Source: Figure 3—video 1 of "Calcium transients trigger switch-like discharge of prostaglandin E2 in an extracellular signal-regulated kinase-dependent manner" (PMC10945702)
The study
The authors use genetically encoded fluorescent biosensors, in cultured Madin–Darby canine kidney (MDCK) epithelial cells and in mouse skin, to study signalling between neighbouring cells, in particular the release of the lipid mediator prostaglandin E2 from single cells and the response of the cells around them.

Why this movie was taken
It records two signals in the same field of a dense MDCK cell layer, with no stimulus or drug described for this experiment. The cells express the calcium sensor GCaMP6s and the FRET sensor of protein kinase A (PKA), Booster-PKA. Left: calcium as GCaMP fluorescence relative to baseline (F/F0), colour scale 1 (dark blue) to 5 (red). Right: the same field, PKA activity as the mKate2/mKOκ ratio, colour scale 0.55 (dark) to 0.95 (pale, near white); higher ratio means higher PKA activity. Wide-field fluorescence microscopy. The printed clock runs from 0m 00s to 8m 15s; the frame interval is not stated for this movie, but the clock and frame count suggest about 5 s. Scale bar 100 µm.

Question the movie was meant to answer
How do calcium and PKA activity vary in time and space across the cell layer, and what relation, if any, is there between the two?

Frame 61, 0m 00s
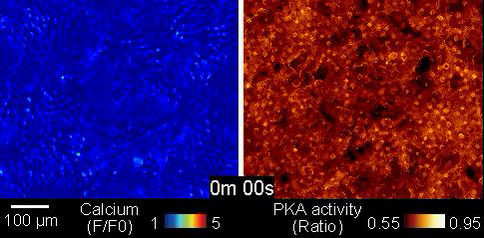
A confluent sheet of MDCK kidney epithelial cells is resting here, with calcium low almost everywhere and PKA moderately and unevenly active. Each cell carries two reporters: GCaMP6s brightens when cytosolic calcium rises, and the Booster-PKA ratio climbs when PKA phosphorylates the sensor, usually because cAMP has gone up. From other work, a calcium rise can activate cytosolic phospholipase A2, which frees arachidonic acid for cyclooxygenases to turn into prostaglandin E2. PGE2 leaves the cell and binds Gs-coupled EP2 and EP4 receptors on neighbours, raising their cAMP and PKA activity. Filming both signals together, without a stimulus, asks whether a spontaneous calcium event in one cell precedes PKA activation around it.

At this moment GCaMP sits near F/F0 of 1 across the layer; only scattered small spots and one roughly cell-sized patch are slightly raised, far below the top of the scale. The PKA ratio lies mostly in the lower to middle range and differs from cell to cell, somewhat lower in the central region than around it, but no discrete radial patch of high activity stands out. The very low-ratio gaps are probably weakly expressing or out-of-focus cells rather than cells with silenced PKA. A single frame cannot show any link between the signals.

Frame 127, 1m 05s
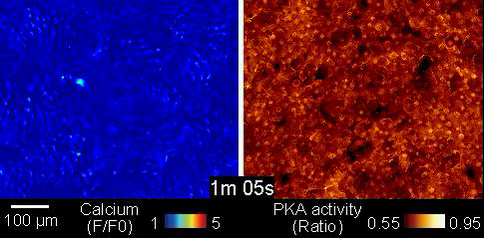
Individual MDCK cells are firing brief, spontaneous calcium transients while their neighbours stay near baseline. The mildly raised cell noted at the start was one of these, back at baseline within 10 s. By 0m 30s several widely separated cells have risen to about F/F0 2–3. One in the lower right of the layer fades within about 10 s, whereas an elongated cell peaks later and stays up until at least 0m 55s. A third dims by 0m 55s and brightens again now, suggesting repeated release. The differing timing and lack of spread argue against a shared trigger or a gap-junction wave; IP3-driven release from the ER is a probable source.

PKA activity shows no clear radial patch around these cells, so a calcium rise does not reliably raise PKA nearby within this interval. A small cluster near the lower edge now has a slightly higher ratio, possibly an early PKA response, but no preceding calcium transient is evident there.

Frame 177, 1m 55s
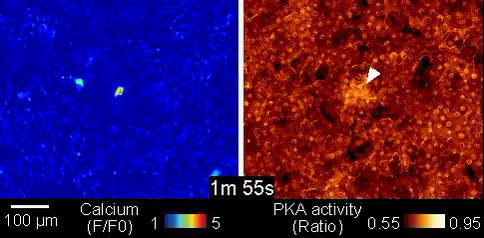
One MDCK cell near the centre starts a calcium burst that its neighbours join, and the cells around it then activate PKA, the first clear pairing of the two signals. The leading cell is faintly raised at 1m 20s and alone at F/F0 above 3 by 1m 25s. At 1m 30s it and an adjacent cell reach the top of the scale, with two more at about 3, so calcium or IP3 probably passes between these few cells. By 1m 45s only the leading cell stays high. PKA is just detectably raised there at 1m 45s and forms a visible patch at 1m 50s, about 80 µm across by 1m 55s. The lag behind the leading cell's jump is therefore about 20–25 s.

The patch includes cells that showed no calcium rise, so a secreted signal, probably PGE2, fits well; cAMP passing through gap junctions remains possible. The lag argues against GCaMP bleed-through.

Calcium alone does not guarantee this: the cell nearby that has been raised since about 0m 25s has no patch. A pair of cells toward the upper left also nears the top of the scale at 1m 45s and subsides by 1m 55s, so far without PKA activation.

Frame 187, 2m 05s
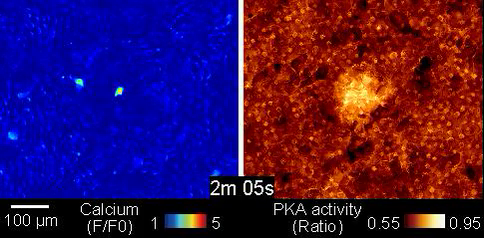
MDCK cells around the burst site are activating PKA more strongly and over a wider area, as expected if a messenger is spreading out from a local source. Between 1m 55s and 2m 05s the patch grows from about 80 to 140 µm across, and its centre climbs to a ratio of 0.8–0.85. It is centred within about 20 µm of the burst cell whose calcium is still high, but slightly nearer the adjacent cell that peaked at 1m 30s and has since recovered. The persistent burster is a plausible source, yet its neighbour, or the group together, cannot be excluded.

The newly recruited cells stay near baseline in GCaMP, so a calcium wave is not carrying the response outward. Diffusing PGE2 raising cAMP through EP2/EP4 would fit. The stronger centre suits a concentration gradient, though cAMP spread through gap junctions is not excluded.

The persistently raised cell just outside the patch still has no response centred on it. Another cell, near the left edge, begins a modest calcium rise at 2m 00s, so far without local PKA activation.

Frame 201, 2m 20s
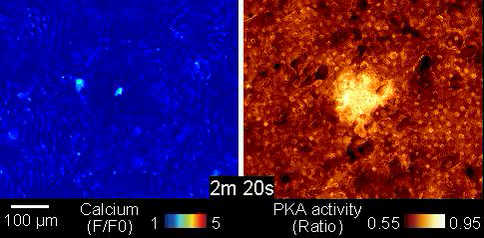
MDCK cells inside the patch raise PKA activity further while cells farther out are still being recruited, as expected from a messenger that keeps spreading. Between 2m 05s and 2m 20s the centre climbs from about 0.85 to above 0.9. The bright core widens only slightly, to about 130–150 µm, but cells with a weaker rise extend the whole responding area from about 150 to 190 µm across. The steep-sided core surrounded by a lower slope suits a concentration gradient, with cAMP and sensor phosphorylation still building in cells already exposed. In other MDCK layers PGE2 signalling is largely confined beneath the tight junctions, to the basolateral space (PMC11496778), so spread along the layer probably dilutes it more than escape into the medium above.

Calcium in the presumed source cell falls from about F/F0 3.5 to 2.5 over the same interval, so PKA keeps rising after the calcium peak. One cell within the right side of the patch stays low, perhaps unresponsive or weakly expressing the sensor.

The left-edge cell subsides and the persistently raised neighbour declines, neither with its own patch, so calcium elevation alone still does not predict release.

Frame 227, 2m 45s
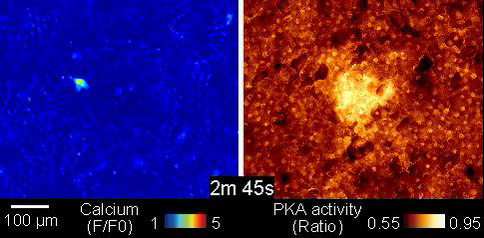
The MDCK cells in the patch reach their PKA peak and begin to sag slightly, while the presumed source cell recovers and the wave still creeps outward. Its calcium falls from about F/F0 2.5 to near baseline by 2m 45s. The patch centre peaks around 2m 20s–2m 30s and by 2m 45s has lost only about a tenth of its rise. Continued calcium elevation is therefore not needed to maintain the response over this interval; lingering PGE2, cAMP not yet degraded by phosphodiesterases, or slow dephosphorylation of the sensor could each sustain it.

The bright core hardly changes, but the weaker fringe around it carries the whole responding area from about 190 to 220 µm across. It is strongest toward the upper left and is also visible below. Slowing growth with falling height fits a limited amount of messenger spreading and diluting, though a small contribution from the persistently raised neighbour is possible.

That neighbour re-intensifies to about F/F0 3–3.5 by 2m 40s. The fringe was already rising beside it, so this new rise cannot have started it, and no strong second patch has formed yet.

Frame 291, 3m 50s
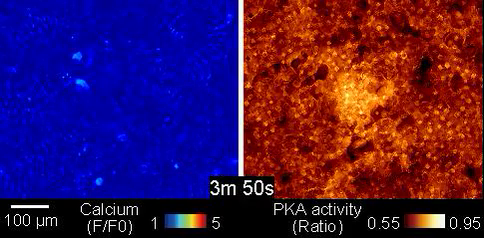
The MDCK cells in the patch are switching PKA back down, with no renewed calcium burst in the presumed source cell. The decline that had just begun continues through the interval, taking the centre from about 0.9 to 0.8 by 3m 50s, far more slowly than it rose. Until about 3m 10s the outermost fringe still holds or gains slightly while the centre falls, reaching 160–180 µm from the burst in places. A peak that drops while its edge creeps outward fits a released pulse spreading and diluting. After that the whole area fades in place, so cAMP breakdown by phosphodiesterases and sensor dephosphorylation probably add to the shut-off.

The persistently raised neighbour declines from about F/F0 3.5 to 2, still without a strong patch of its own. Toward the upper left, a brief single-cell transient at 2m 55s leaves local PKA flat.

Near the lower edge, PKA is modestly raised before a cell there begins its calcium rise around 3m 35s, so that rise cannot have started it. A cell above the persistent neighbour has been faintly raised since about 2m 45s and reaches nearly F/F0 2 by 3m 50s, inside the existing fringe.

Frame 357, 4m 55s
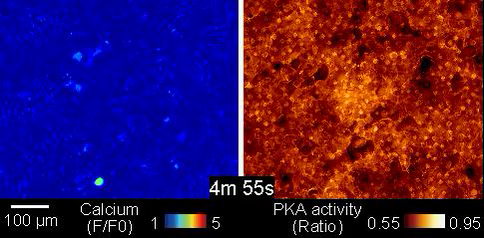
A second small group of MDCK cells produces a very strong calcium burst, but the cells around it do not activate PKA. The arrowed cell, below and to the left of the fading patch, is at baseline at 4m 05s and alone at the top of the GCaMP scale at 4m 10s. Cells beside it join by 4m 15s at about F/F0 3–3.5, all fall together by 4m 20s and are near baseline by 4m 30s. This repeats the first burst's pattern of one leader followed by its neighbours. About 45 s after the burst PKA there is still only sinking, whereas the first burst gave a visible patch within 25 s. A high peak, even in several cells, therefore seems insufficient. One cell of the first group stayed raised much longer, so duration may matter. This group may instead lack enough cPLA2 or cyclooxygenase activity, and because it lies in the fringe of the first wave, receptor desensitisation is also possible.

The lower-edge cell fluctuates, then climbs above F/F0 3 by 4m 45s, also without a new patch. The original patch keeps fading in place, from about 0.8 to 0.77, and still holds a little under half of its peak rise.

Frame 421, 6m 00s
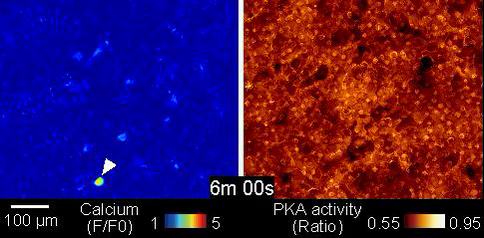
The MDCK cell near the lower edge is cycling its calcium rather than firing once, probably through repeated IP3-driven release and reuptake by the ER. It falls from about F/F0 3 to near baseline by 5m 25s, begins a modest rise by 5m 35s and reaches roughly 3–3.5 by 6m 00s. Its earlier elevation has produced no distinct PKA patch, which weakens the idea that lasting moderate calcium is enough for release. The new rise is too recent to judge.

Two adjacent cells toward the upper left peak within about 10 s of each other, around 5m 05s and 5m 15s, perhaps locally coupled. Another cell below the old patch peaks near 5m 45s. None gains a PKA patch.

The late response left open for the second strong burst has not appeared almost two minutes on, so that group probably released too little messenger. Cells in the original patch are still recovering: PKA has lost half of its rise by about 4m 30s and roughly a third remains at 6m 00s. Activation within tens of seconds is thus followed by a recovery of several minutes, probably set by cAMP breakdown and sensor dephosphorylation.

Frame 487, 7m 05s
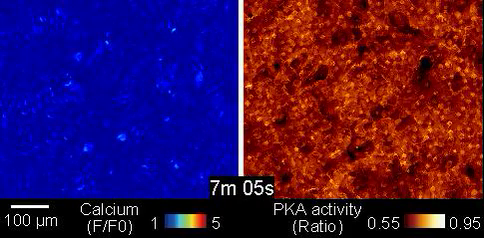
The MDCK cell near the lower edge completes its strongest calcium burst so far, yet the cells around it do not activate PKA. The arrowed cell climbs from about F/F0 3–3.5 to the top of the scale by 6m 05s–6m 15s, is still near 4 at 6m 20s, and is nearly at baseline by 6m 30s; pumping back into the ER and out of the cell probably drives this fall. No adjoining cells rise with it. By 7m 05s, 50 s after the peak ended, no patch has formed, although the first burst gave a visible one within 25 s.

After the upper-left pair and the second group, this is the third strong burst without a response, so peak calcium alone is insufficient. Duration is a weaker explanation than before: this cell stayed above F/F0 2 for about 50 s, close to the first persistent burster, although it spent only 15 s above 4 against 30 s. Differences in cPLA2, cyclooxygenase or upstream signalling may matter as much.

A modest transient of about F/F0 2 in the left half, around 6m 15s–6m 50s, also leaves no patch. The original patch is still faintly visible and fades to about a fifth of its peak rise.

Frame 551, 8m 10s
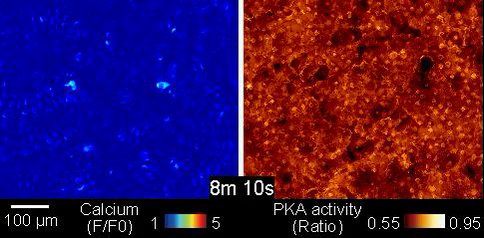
Single MDCK cells keep releasing calcium spontaneously as the movie closes, while PKA across the layer stays without any new patch. A cell in the right half rises from 7m 25s to about F/F0 2 by 7m 35s, subsides, and is raised again at 8m 10s. The left-half cell that fired around 6m 30s is raised again by 7m 45s, nears F/F0 3 from 7m 55s and is only partly down at 8m 10s. Repeated ER release and reuptake probably drives both. A third, low in the layer, is raised at 7m 55s but back near baseline within 15 s. Their neighbours do not follow.

The first rise has had over 30 s without a local PKA response; the later ones are too recent to judge firmly. The original patch is barely distinguishable from the surrounding mosaic, with about 15% of its peak rise left, so shut-off is close to complete.

Over the movie, calcium transients are frequent and a strong PKA patch occurs once, after a strong group burst in which one cell stayed high. That order fits calcium-triggered PGE2 release that needs more than a calcium rise, but one pairing without a blocker cannot prove cause.

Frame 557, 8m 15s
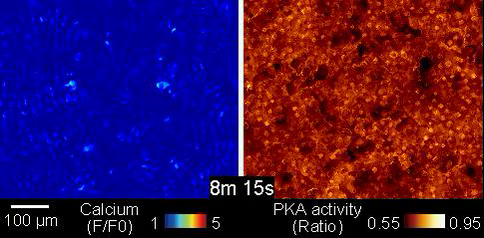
The MDCK layer does not visibly change its signalling over these last 5 s. The two cells still raised, one in each half of the layer, stay near F/F0 2 and dim slightly, as expected if calcium is being cleared back into the ER and out of the cell. Their neighbours stay near baseline, so neither rise is spreading.

No PKA patch forms around either cell; the fine changes in ratio are scattered over the whole layer and probably reflect small focus or ratio noise. The left-half cell has now been raised for about 30 s, longer than the 20–25 s lag of the one clear response, so a strong release from it looks less likely but is not excluded. The right-half cell's renewed rise, about 15 s old, is too recent to judge, because the recording ends here.

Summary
This resting MDCK layer combines frequent calcium transients, mostly in single cells, with one local PKA response shared by many cells. From other work, calcium can activate cPLA2, cyclooxygenases then make PGE2, and EP2/EP4 receptors raise cAMP and PKA in neighbours (PMC11496778). At 0m 00s calcium is near baseline and PKA uneven. Scattered cells fire from 0m 25s without clear PKA patches. At 1m 25s one central cell jumps above F/F0 3, at 1m 30s a small group reaches the top of the scale, and the leading cell then stays high. PKA is first detectable there at 1m 45s and forms a patch by 1m 50s. The responding area spreads to about 150 µm across at 2m 05s, 190 µm at 2m 20s and 220 µm at 2m 45s, and its centre peaks above a ratio of 0.9 around 2m 20s–2m 30s. It then declines slowly, with half of the rise lost by about 4m 30s, a third left at 6m 00s and about 15% at the end. Three other strong bursts, at 1m 45s toward the upper left, at 4m 10s and at 6m 05s–6m 15s, produce no patch. Weaker transients continue to 8m 15s.

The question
The movie answers the question partly. It clearly shows how the signals differ: calcium rises are frequent, mostly brief and confined to one or a few cells, whereas the one strong PKA patch spans many cells and lasts minutes. The frames from 1m 20s to 2m 20s show calcium leading PKA by about 20–25 s, with PKA rising in cells whose calcium stays near baseline. The frames around 1m 45s, 4m 10s–4m 55s and 6m 05s–7m 05s show that even a strong calcium peak is not sufficient. The order fits calcium-triggered release of a diffusing messenger, probably PGE2, but one pairing without inhibitors cannot prove cause, identify the messenger or exclude gap-junction cAMP.

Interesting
1. Calcium peak height does not separate the productive burst from the silent ones, and neither does total time raised. One cell outside the patch stayed above F/F0 2 for about three and a half minutes; before the patch reached it, 90 s of that elevation had raised no PKA. The first burster was above 4 for about 30 s, against 15 s or less in the silent ones, so time at high calcium remains possible. The cell's competence is the alternative: related work reports that calcium transients give this response in MDCK cells with high ERK activity (PMC11496778). Confidence is low, with one success and an uncertain source within the burst group. Optogenetic calcium pulses of varied length in cells carrying an ERK sensor would separate these.

2. The wave's edge keeps creeping outward, reaching 160–180 µm from the burst by about 3m 10s, while its centre is already falling. This suggests a limited pulse of messenger spreading and diluting. Confidence is moderate for the pattern and low for the mechanism. EP2/EP4 or gap-junction blockers would identify the route. Opening the cell junctions should distort a signal confined to the basolateral space.

3. Several later calcium events, including the 4m 10s burst, arise in cells whose PKA was already modestly raised, and a slight PKA rise near the lower edge precedes the calcium cycles there. cAMP may sensitise IP3 receptors, or these may coincide by chance. Confidence is low, because other cells fired with no prior PKA rise. Photoactivated adenylyl cyclase could test whether raised cAMP increases transient frequency.

